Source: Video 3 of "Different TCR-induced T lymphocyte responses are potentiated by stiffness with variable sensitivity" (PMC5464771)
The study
The authors place human primary CD4+ T lymphoblasts (effector T cells expanded in culture from blood donors) on polyacrylamide gels of three stiffness values (0.5, 6.4 and 100 kPa) and ask whether substrate stiffness affects migration, shape and activation.

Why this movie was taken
It is one of a set filmed in the first 20-30 min of contact, covering each stiffness with two coatings: ICAM-1-Fc alone (a ligand of the integrin LFA-1), or ICAM-1-Fc with anti-CD3 and anti-CD28 antibodies. This one shows the stiffest gel, 100 kPa, coated with ICAM-1-Fc alone, so without anti-CD3 or anti-CD28. Single panel, transmitted light, greyscale, no fluorescent marker; 10x or 20x objective, cells in culture medium. One frame every 5 s; the printed clock, t(s), runs from 0 to 500. No scale bar is visible in the frames supplied.

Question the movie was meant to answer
How do T lymphoblasts behave on this gel over a few minutes, in terms of whether, how fast and how far individual cells move?

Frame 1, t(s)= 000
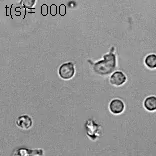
These are effector CD4+ T cells settling on a stiff gel whose only specific ligand is ICAM-1. Each cell can bind it through the integrin LFA-1. In T cells generally, chemokine or earlier activation shifts LFA-1 to its high-affinity form, and talin then links it to actin. Actin polymerisation pushes out a flat leading lamella, while myosin II contracts the rear, often drawn into a uropod, and pulls it off the substrate. Without anti-CD3 and anti-CD28 there is no deliberate TCR or costimulatory stop signal, so the test is whether adhesion to a 100 kPa surface is enough to support crawling, and how fast and how far.

At the start the population is mixed. Most cells are still compact and round with a sharp refractile rim, so they have landed but barely spread; one carries a small bump on its margin. One cell has clearly spread: its low-contrast, smoothly curved edge looks like a thin lamella, and two narrow processes extend from the opposite side, probably rear attachments or retracting tails. If so, it should advance with the curved edge leading, toward or past the round cell beside it. The granular, irregular cells may be dying or damaged. A single frame cannot show who is moving.

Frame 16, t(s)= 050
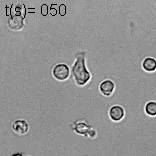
Integrin adhesion to ICAM-1 is supporting fast crawling in a few cells, while most stay round. The spread cell repolarised and moved about one and a half round-cell diameters in 50 s, opposite to my prediction: it advanced on the side away from its round neighbour. Its forward process broadened into a low-contrast lamella, probably actin-driven, while the rear stretched to a point at 15 s and then shortened to a knob, consistent with myosin II contraction and release of LFA-1 bonds. The front then turned alongside another round cell. The former neighbour shifted as the tail shortened, so it may have been tugged; from 35 s, soon after the tail left it, it carries a small bulge on the side away from the crawler, its first shape change.

A second crawler enters from the upper edge, flat in front with a narrower tail that ends in a dark knob. The granular cell near the lower edge is not dying as I suggested: it extends and withdraws processes, then spreads a thin lamella with a trailing knob.

The round cells' mostly small shared displacement, matched by the faint debris, looks like passive drift.

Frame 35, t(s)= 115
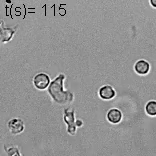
The main crawler has reversed its polarity. Its thin forward end narrowed into a dark tail by 70 s, while the former rear pushed out two processes that merged into a new lamella by 95 s. A reversal this quick probably means that actin polymerisation switched ends while myosin II contracted the old front. The lamella then swept sideways, leaving the cell crescent-shaped with a shortening tail at 115 s. The cell body shifted nearly two round-cell diameters in 65 s.

The round neighbour it now touches moved more than one diameter, much further than the other round cells, so drift alone cannot explain its motion. It was probably pushed or dragged, implying weak adhesion.

The granular cell shifted nearly one diameter while extending and withdrawing pointed processes. Its knob now sits on its flank, so it is more likely a bleb or attached fragment than the uropod I implied. The second crawler keeps advancing: its knob trailed on a drawn-out neck until 100 s, the neck was gone by 105 s as the body jumped forward, probably a rear release, and the cell now lies partly beyond the side edge. Another irregular cell enters from below. The cell that had bulged smoothed out by 70 s, and the remaining round cells still have not spread.

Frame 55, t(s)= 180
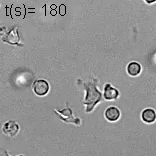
The main crawler keeps crawling but steers by moving its protrusive edge around its perimeter. Its lamella broadened on the side away from its round neighbour, and the tail let go of that cell by 135 s. It advanced fastest until about 145 s, then slowed as it stretched sideways to this path, now ending in a ragged thin edge and an opposite narrowing tail. It covered about two round-cell diameters in 65 s, roughly 15-20 µm/min if a rounded lymphoblast is 8-10 µm. The abandoned neighbour nearly stopped once contact broke, supporting my view that it had been dragged or pushed.

One round cell has now begun to polarise: it elongated by 125 s, before the crawler came alongside, then became angular with a dark knob. It is the cell that the crawler's tail touched in the first 25 s and that bulged soon afterwards, so renewed contact did not trigger this, but a delayed effect of the earlier one cannot be excluded. Adhesion and cortical actomyosin are probably breaking its symmetry, though it has barely moved.

The granular cell touched the crawler's trailing side, then drew out into a spindle with little net travel. Blurred cells drifting above the focal plane suggest settling continues.

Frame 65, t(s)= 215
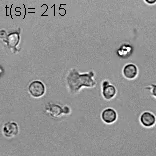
The main crawler has turned its front again without stopping. The ragged edge gave way to a smooth lamella by 190 s, which then swung about a quarter turn, away from the knobbed neighbour. A brief process reached toward that neighbour's knob at 205 s and withdrew. By 215 s a broad front leads and a narrower rear carries two small knobs, probably retraction sites where myosin II is freeing LFA-1 bonds. The crawler advanced about one round-cell diameter in 35 s, a pace similar to before.

The neighbour that had begun to polarise withdrew its corners and rounded up, keeping its knob, so that attempt has not yielded crawling. The granular cell moved roughly two-thirds of a diameter with its knob trailing on a narrow neck, making a uropod plausible again.

Out-of-focus cells are swept past much faster than the round cells, one coming nearer focus. Some round cells shift slightly while the faint debris stays put, suggesting fluid nudges weakly attached cells.

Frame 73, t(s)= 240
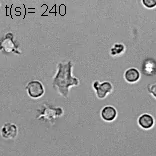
The main crawler is still pulling itself forward but has split its front. Its two rear knobs merged into one tail by 225 s as a rounded lamella spread ahead, and the body advanced nearly one round-cell diameter in 25 s, at least its usual pace. From 235 s it stretched across its path, ending with ragged points at one end, a tapered process at the other and the knob on its flank. Two actin-driven protrusions are probably competing, as when it stretched before its last turn.

The knobbed neighbour is deforming again: it became two-lobed, its knob drawn out on a neck, yet it moved only about a third of a diameter. Its cortex is probably contracting without enough LFA-1 grip for traction. The round cell ahead of the crawler has raised a small point on its far side, before any contact.

The granular cell advances behind spiky processes with its knob trailing, strengthening the uropod reading. The object that came into focus looks like a granular clump, probably debris rather than the settling cell I suggested.

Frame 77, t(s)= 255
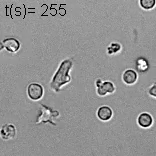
The main crawler is resolving its split front rather than making much progress. The end that had tapered widened into the leading edge by 245 s, angled toward the round cell ahead, while the opposite ragged end drew into a thin point and rounded off by 255 s, leaving a faint strand. The flank knob was pulled in, and the cell became narrower. Its body moved only about a quarter of a round-cell diameter in 15 s, so reorganising actin and myosin II around one axis probably costs it speed.

The knobbed neighbour edged away from its knob, against the slight drift of nearby round cells, and briefly put out a thin process. It may therefore have more grip than I suggested. The round cell ahead lost its small point before contact.

The granular cell stretched sideways into a star with little travel. The second crawler, which came in from the upper edge and has stayed at the side edge, withdrew its spiky processes and became a smooth oval on a narrow neck, probably partial detachment or a new polarised shape.

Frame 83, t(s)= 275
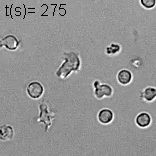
The main crawler has reversed again, so the end I named as the winning front lost. That end tapered from 260 s and became the narrow rear, while the opposite end, which I had read as rounding off, bent and spread a broad, ragged lamella by 275 s. The flank knob disappeared as the body advanced about 0.8 round-cell diameter in 20 s, away from the round cell it had faced. Actin polymerisation probably took over at the former trailing end while myosin II pulled in the old front; no contact was visible before the switch.

The knobbed neighbour again extended a short process opposite its knob, at 260-265 s, then withdrew it and barely moved. It polarises but does not sustain a front.

The granular cell collapsed from a star into a spindle, with little travel. The neck-bearing cell put out and retracted a process, making simple detachment less likely. A cell whose process had been reaching in at the opposite edge since about 195 s now enters behind short spikes. Round cells still shift without spreading, one by 0.4 diameter.

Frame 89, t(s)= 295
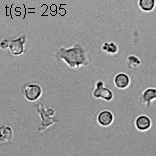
The second crawler, the neck-bearing cell, is crawling clearly again: it spread a thin rim on its free side by 285 s and advanced about half a round-cell diameter, drawing its round trailing knob back into view. It had the same knob at its rear when it came in from the upper edge, which settles my doubt about the neck in favour of polarised motility with a uropod-like rear, rather than detachment.

The main crawler kept the front chosen in its last reversal and moved about 0.7 diameter in 20 s. Its narrow rear shortened by 285 s, probably through myosin II contraction and LFA-1 release, but it then spread across its path again, with a point at one end and a thin lamella at the other. Front splitting looks recurrent.

The round cell it left behind raised a point at 280-285 s, then became angular, without evident travel beyond drift. The knobbed neighbour extended a blunt process at 290 s, now beside rather than opposite its knob, and barely moved. The granular cell branches in place with its knob on its flank, weakening the uropod reading there.

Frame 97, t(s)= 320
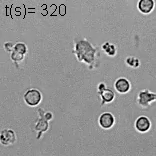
The main crawler has kept one front through this interval instead of reversing. Its opposite point drew into a narrow tail by 305-310 s, then shortened and was taken into the body by 320 s, as expected if myosin II contracts the rear and LFA-1 bonds release. A broad, ragged edge led, and the body advanced about 0.8 round-cell diameter in 25 s, near its usual pace.

The newcomer at the opposite edge now looks like a third crawler: by 305 s it was a wedge with a wide front and narrow rear, and its edge advanced nearly half a diameter before breaking into spikes and slowing. The neck-bearing crawler made little headway; it lost its thin rim and became two-lobed.

The angular cell the crawler left behind rounded up again by 310 s, another abandoned symmetry break. The knobbed neighbour became compact and pushed out one thin process, while the granular cell became a spindle. In the last step even the debris moved with the round cells, so that shift is not migration.

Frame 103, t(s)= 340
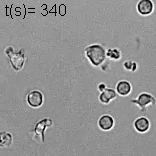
The main crawler is in a sustained run: the front it kept last time still leads, and the body moves another 0.7 round-cell diameter or so in 20 s, about its usual pace. Its ragged margin smooths into a rounded front with a tapering rear corner by 335-340 s. Actin growth and myosin II contraction are probably aligned on one axis. It has nearly reached a granular clump, which shifts ahead of it more than the round cells drift, perhaps pushed by an unseen thin lamella.

The neck-bearing cell resumes crawling. Its two lobes merge by 325 s, and the body advances about half a diameter toward the thin process it had extended, the knob trailing. The newcomer loses its broad spiky front, becomes smoother and extends a pointed process by 340 s, with little travel.

The knobbed neighbour turns angular, then two-lobed, its knob almost fixed: it deforms without traction. The granular cell withdraws one process and lengthens another, barely moving. The round cells remain unspread.

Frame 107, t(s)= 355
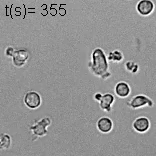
The main crawler's run continues, but it has turned away from the granular clump. A faint flank process, already present at 340 s and overlooked in my last note, grew into a thin lamella by 350 s. The old front then narrowed into a smooth rear, probably under myosin II contraction. The body became elongated and moved about half a round-cell diameter in 15 s, so this turn cost little speed. The clump and its untouched companion shifted together, which weakens my idea that the crawler pushed the clump.

The knobbed neighbour has let go at its rear. Its dark knob, held almost in place until 340 s, was reduced to a thin stalk and pale loop at 345-350 s and re-formed by 355 s about 0.7 diameter away, while the body moved about 0.4 diameter, beyond the local drift, and a blunt process formed on the far side. It can therefore gain ground, contrary to "without traction", although one step is not sustained crawling.

The newcomer withdrew its side processes into a streamlined body with a hooked tail, but barely advanced. The neck-bearing cell rounded up, then spread a thin rim after shifting about a third of a diameter. The granular cell exchanged its long process for a flat, spiky margin, almost in place.

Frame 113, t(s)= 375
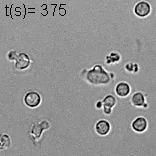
The main crawler is crawling efficiently along the axis of its last turn. The body moved about 0.85 round-cell diameter in 20 s, directly away from its smooth narrow rear. The leading side fanned out into a broad front by 365-370 s, while the rear shortened to a hump, as expected if actin spreads the front and myosin II contracts the back. By 375 s the cell lies across its path with small knobs at both ends, a shape that has often preceded a turn.

The newcomer withdrew its pointed process, leaving a faint remnant until 370 s, and shortened its hooked tail to a knob. Its rounded front now lies on another side, but it gained only about a quarter diameter, so it is repolarising more than travelling.

The knobbed neighbour spread a thin margin at 365-370 s, then became two-lobed; its knob swung half a diameter while the body moved little. The granular cell extended a faint lamella opposite its knob, favouring a uropod again. Round cells remain unspread.

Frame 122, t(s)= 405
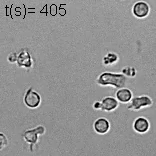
The main crawler has turned, as its stretched shape suggested. The end facing the round cell grew from a knob into a broad, low-contrast lamella by 395 s, while the opposite end became the tail and shortened into the body by 405 s. Actin growth probably won at one end as myosin II contracted the other. The body moved about one round-cell diameter in 30 s, close to the pace of its straight run, so the turn cost little. The round cell beside the lamella shifted about 0.4 diameter away, more than the other round cells, so it was probably pushed.

The newcomer extended ragged processes from 380 s, then abruptly lengthened on the opposite side, taking in its knob; its new front is undecided. The granular cell moved about half a diameter with its knob following, strengthening the uropod reading. The knobbed neighbour withdrew its second lobe with little travel.

The isolated round cell, the one the crawler dragged early on and later faced, showed only a small point at 380-385 s and none at 390 s, then put out a thin process at 395 s that reached about a third of a diameter by 405 s. It breaks symmetry with no cell touching it, but it has not moved.

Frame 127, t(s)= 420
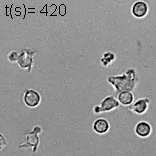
The main crawler is in a fast advance behind the lamella that won its last turn. Its front fans out while the rear narrows, and both ends move about 0.7 round-cell diameter in 15 s, at least as fast as its recent run. That coordination suggests actin-driven spreading at the front matched by myosin II contraction and LFA-1 release at the back. One side of the lamella reaches the smaller granular clump by 410 s and spreads around or beneath it, leaving it almost in place.

The adjacent round cell shifts only 0.2 diameter, while an untouched one shifts about 0.3, so my claim that the crawler pushed it is less secure.

The newcomer's new extension failed: it shrank to a thin stub from 410 s, and a ragged process reappeared opposite. The knobbed neighbour stretches into a spindle with little travel. The isolated round cell lost its process, another abandoned symmetry break. The other two knob-bearing cells grow fresh spikes opposite their knobs by 420 s, consistent with front-rear polarity, but gain little ground.

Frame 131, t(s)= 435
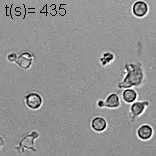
The main crawler has turned about a quarter while still running, with little loss of speed. By 425-430 s its broad lamella led along the flank away from its tail, and the body advanced about 0.75 round-cell diameter in 15 s. The tail swung along behind and stayed narrow, so myosin II contraction and LFA-1 release probably kept pace with the new actin front. The smaller clump now lies on its trailing side. The round cell at its flank shifted 0.3 diameter in much the same direction as the crawler, so dragging is more plausible than pushing, although other round cells drifted by about 0.2.

The knobbed neighbour became a wedge by 425 s, broad edge opposite the knob; body and knob moved together about 0.3-0.4 diameter, its clearest coordinated step so far. The newcomer briefly spread a thin rim at 425 s, but it collapsed to a filament while the opposite stub lengthened.

Of the other two knob-bearing cells, the one near the lower edge advanced about a third of a diameter behind a thin, spiky lamella, its knob following. The other withdrew its spikes and stayed put.

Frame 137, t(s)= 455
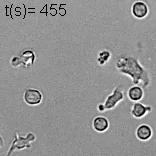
The main crawler has split its front again, and this run has slowed. A thin lamella emerged on its outer flank by 440 s and lengthened, while the opposite end stretched toward the larger granular clump. Meanwhile the tail swung round by about one round-cell diameter and shortened to a stub between them, but the body moved only about half a diameter in 20 s. Competing actin fronts probably divide the traction. The smaller clump seems to have travelled with the cell's ragged end, so it is probably stuck to it, unlike at 420 s.

The adjacent round cell shifted about 0.4 diameter in the tail's direction, more than the other nearby round cells, which favours dragging.

The knobbed neighbour's broad edge broke up and narrowed into a blunt process, leaving it elongated with little net travel. The granular cell drew out a long process opposite its knob; body and knob followed by about a third of a diameter. The neck-bearing cell advanced similarly after its spikes retracted. The isolated round cell turned boxy, while the newcomer lost its filament but kept its stub.

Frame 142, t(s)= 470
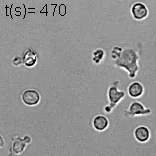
The main crawler has resolved its split front and sped up again. The outer-flank lamella shortened to a blunt corner by 460 s and was absorbed by 470 s. A rounded, low-contrast lamella then led away from the adjacent round cell, with one knobbed tail behind, and the body moved about 0.7 round-cell diameter in 15 s. Actin growth and myosin II contraction are probably aligned again. The smaller clump kept pace beside the new front, favouring attachment.

The knobbed neighbour shows a probable rear release: its knob stayed fixed until 465 s, then jumped about 0.4 diameter in 5 s as the body crept forward and forked into two processes. Its knob may therefore anchor it, so weak grip is not its only limit.

The granular cell absorbed its long process into a broad, thin margin, advancing about 0.3 diameter with its knob following. The newcomer stretched a faint lamella opposite its lengthening stub but barely moved, probably pulled two ways. The boxy round cell smoothed into an oval without crawling.

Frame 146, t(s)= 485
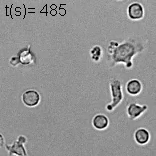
The main crawler is pulling in its rear while spreading thin protrusions, and this slows it a little. Its tail knob moved about 0.7 round-cell diameter in 15 s but the body only about half, so the rear shortened as myosin II contraction and LFA-1 release would predict. A new faint lamella appeared at the front corner by 475 s, reaching the patch of faint debris there, and extended outward by 485 s while the opposite margin became ragged. Actin growth is probably divided again. The smaller clump kept pace with the body, further supporting attachment.

The knobbed neighbour resolved its fork: it absorbed the side process by 485 s and filled the other into a broad column, its knob almost fixed, so it elongated more than it travelled. The newcomer took in its faint lamella and shortened its stub as the body shifted about 0.2 diameter away from it, favouring the stub as rear.

The cell near the lower edge broke its margin into spiky arms, its knob moving 0.35 diameter. The other knob-bearing cell shifted knob-first, little beyond the drift of some round cells, so this step is not uropod-trailing crawling.

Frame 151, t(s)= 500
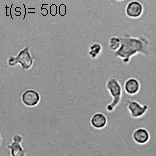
The main crawler is favouring its outer-flank protrusion, which spreads into a broad, ragged front. The opposite end stretched to a point by 495 s, then shortened, consistent with myosin II contraction and LFA-1 release. Its body advanced about 0.55 round-cell diameter in 15 s. The smaller clump still touches it but lagged, moving hardly more than the untouched clump, which weakens my attachment reading.

The knobbed neighbour shifted its bulk forward and thinned its rear to a neck, but its knob stayed fixed, again suggesting an anchor. The neck-bearing cell flattened from a bright, rounded body to an angular one, and the cell near the lower edge withdrew its arms; neither clearly travelled. The newcomer's faint lamella collapsed again.

Over 500 s, ICAM-1 without added anti-CD3/CD28 supported fast crawling with repeated turns and reversals in a few cells, several unproductive polarisation attempts, and little active movement by most round cells. This movie alone cannot assign the behaviour to stiffness; that needs the softer gels.

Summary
LFA-1 binding to ICAM-1 probably gives these effector CD4+ T cells their grip, while actin growth extends the front and myosin II contraction with bond release retrieves the rear; none of these molecules is labelled. From 0 s a broad, thin cell crawled almost continuously. It reversed between 50 and 95 s and again at 260-275 s, ran more steadily from 295 to 375 s, and then turned or split its front repeatedly until 500 s. Two slower crawlers trailed a rounded, uropod-like knob: the granular cell, which I first took for dying, and the neck-bearing cell, which entered from the upper edge at the start and stayed in or at the edge of view throughout. The knobbed neighbour, touched by the crawler's tail in the first 25 s, polarised from about 125 s but travelled only in occasional steps, and a late-entering cell kept repolarising with little progress after 320 s. One isolated round cell raised and withdrew points or processes several times; the other round cells stayed smooth. By 500 s about half the cells in view were still round, mostly drifting rather than crawling.

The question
This movie answers it partly. Crawling varies strongly between cells. The main crawler covered roughly 17 round-cell diameters, about 16-20 µm/min if a rounded cell is 8-10 µm, yet measured against the faint debris it ended only about 2.8 diameters from its start. The granular cell was slower but ended further away, about five diameters against the debris and nearly four against a loose round cell, roughly 5 µm/min. The neck-bearing cell gained about one diameter from 240 to 420 s, near 3 µm/min. Most round cells and the granular clumps slid one to two diameters the same way relative to the debris, as loosely attached bodies in slow flow would; the isolated one went further, partly while touching the crawler. For comparison, T lymphoblasts on ICAM-1 averaged 13-17 µm/min in one study (PMC2994845), and in another only 19% migrated, at a mean of 5 µm/min (PMC3428288). Few cells, drift and the missing scale limit precision. Cells trailing knobs also crawl in the companion ICAM-1 movies on the 0.5 and 6.4 kPa gels, so crawling itself does not need the stiffest gel; ranking the gels needs many tracked cells.

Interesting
1. The fast crawler often stretched across its path before turning or reversing, and at 260-275 s no visible contact preceded the switch. Competing actin fronts could steer it. The pattern is clear in this one cell; the mechanism is a guess. Image F-actin and myosin II, then inhibit Arp2/3 or ROCK.

2. The granular, knob-trailing cell held direction better than the fast, broad crawler: a third of its pace but a longer net displacement. A stable uropod may stabilise polarity, but the loose round cells drifted in a similar direction, so flow may have helped it, and the other knob-trailing cells travelled little. Confidence is low. Track many cells without flow, score their shape, and label ERM proteins or CD44 to identify uropods.

3. The knobbed neighbour's knob stayed nearly fixed, gave way at 340-355 s and again at 465-470 s, then held to 500 s as the body elongated. T cells that polarise but move around a fixed contact point have been scored as "tethers" on ICAM-1 (PMC3428288), and blocking calpain leaves the rear attached and the cell elongated, whereas the uropod normally projects free of the substrate (PMC2994845). Slow rear detachment may therefore limit some cells, whereas weak adhesion may limit round ones. Confidence is moderate for the anchor, low for its cause. Combine interference reflection imaging and traction force microscopy with LFA-1 blockade, a lower ICAM-1 density or calpain inhibition.

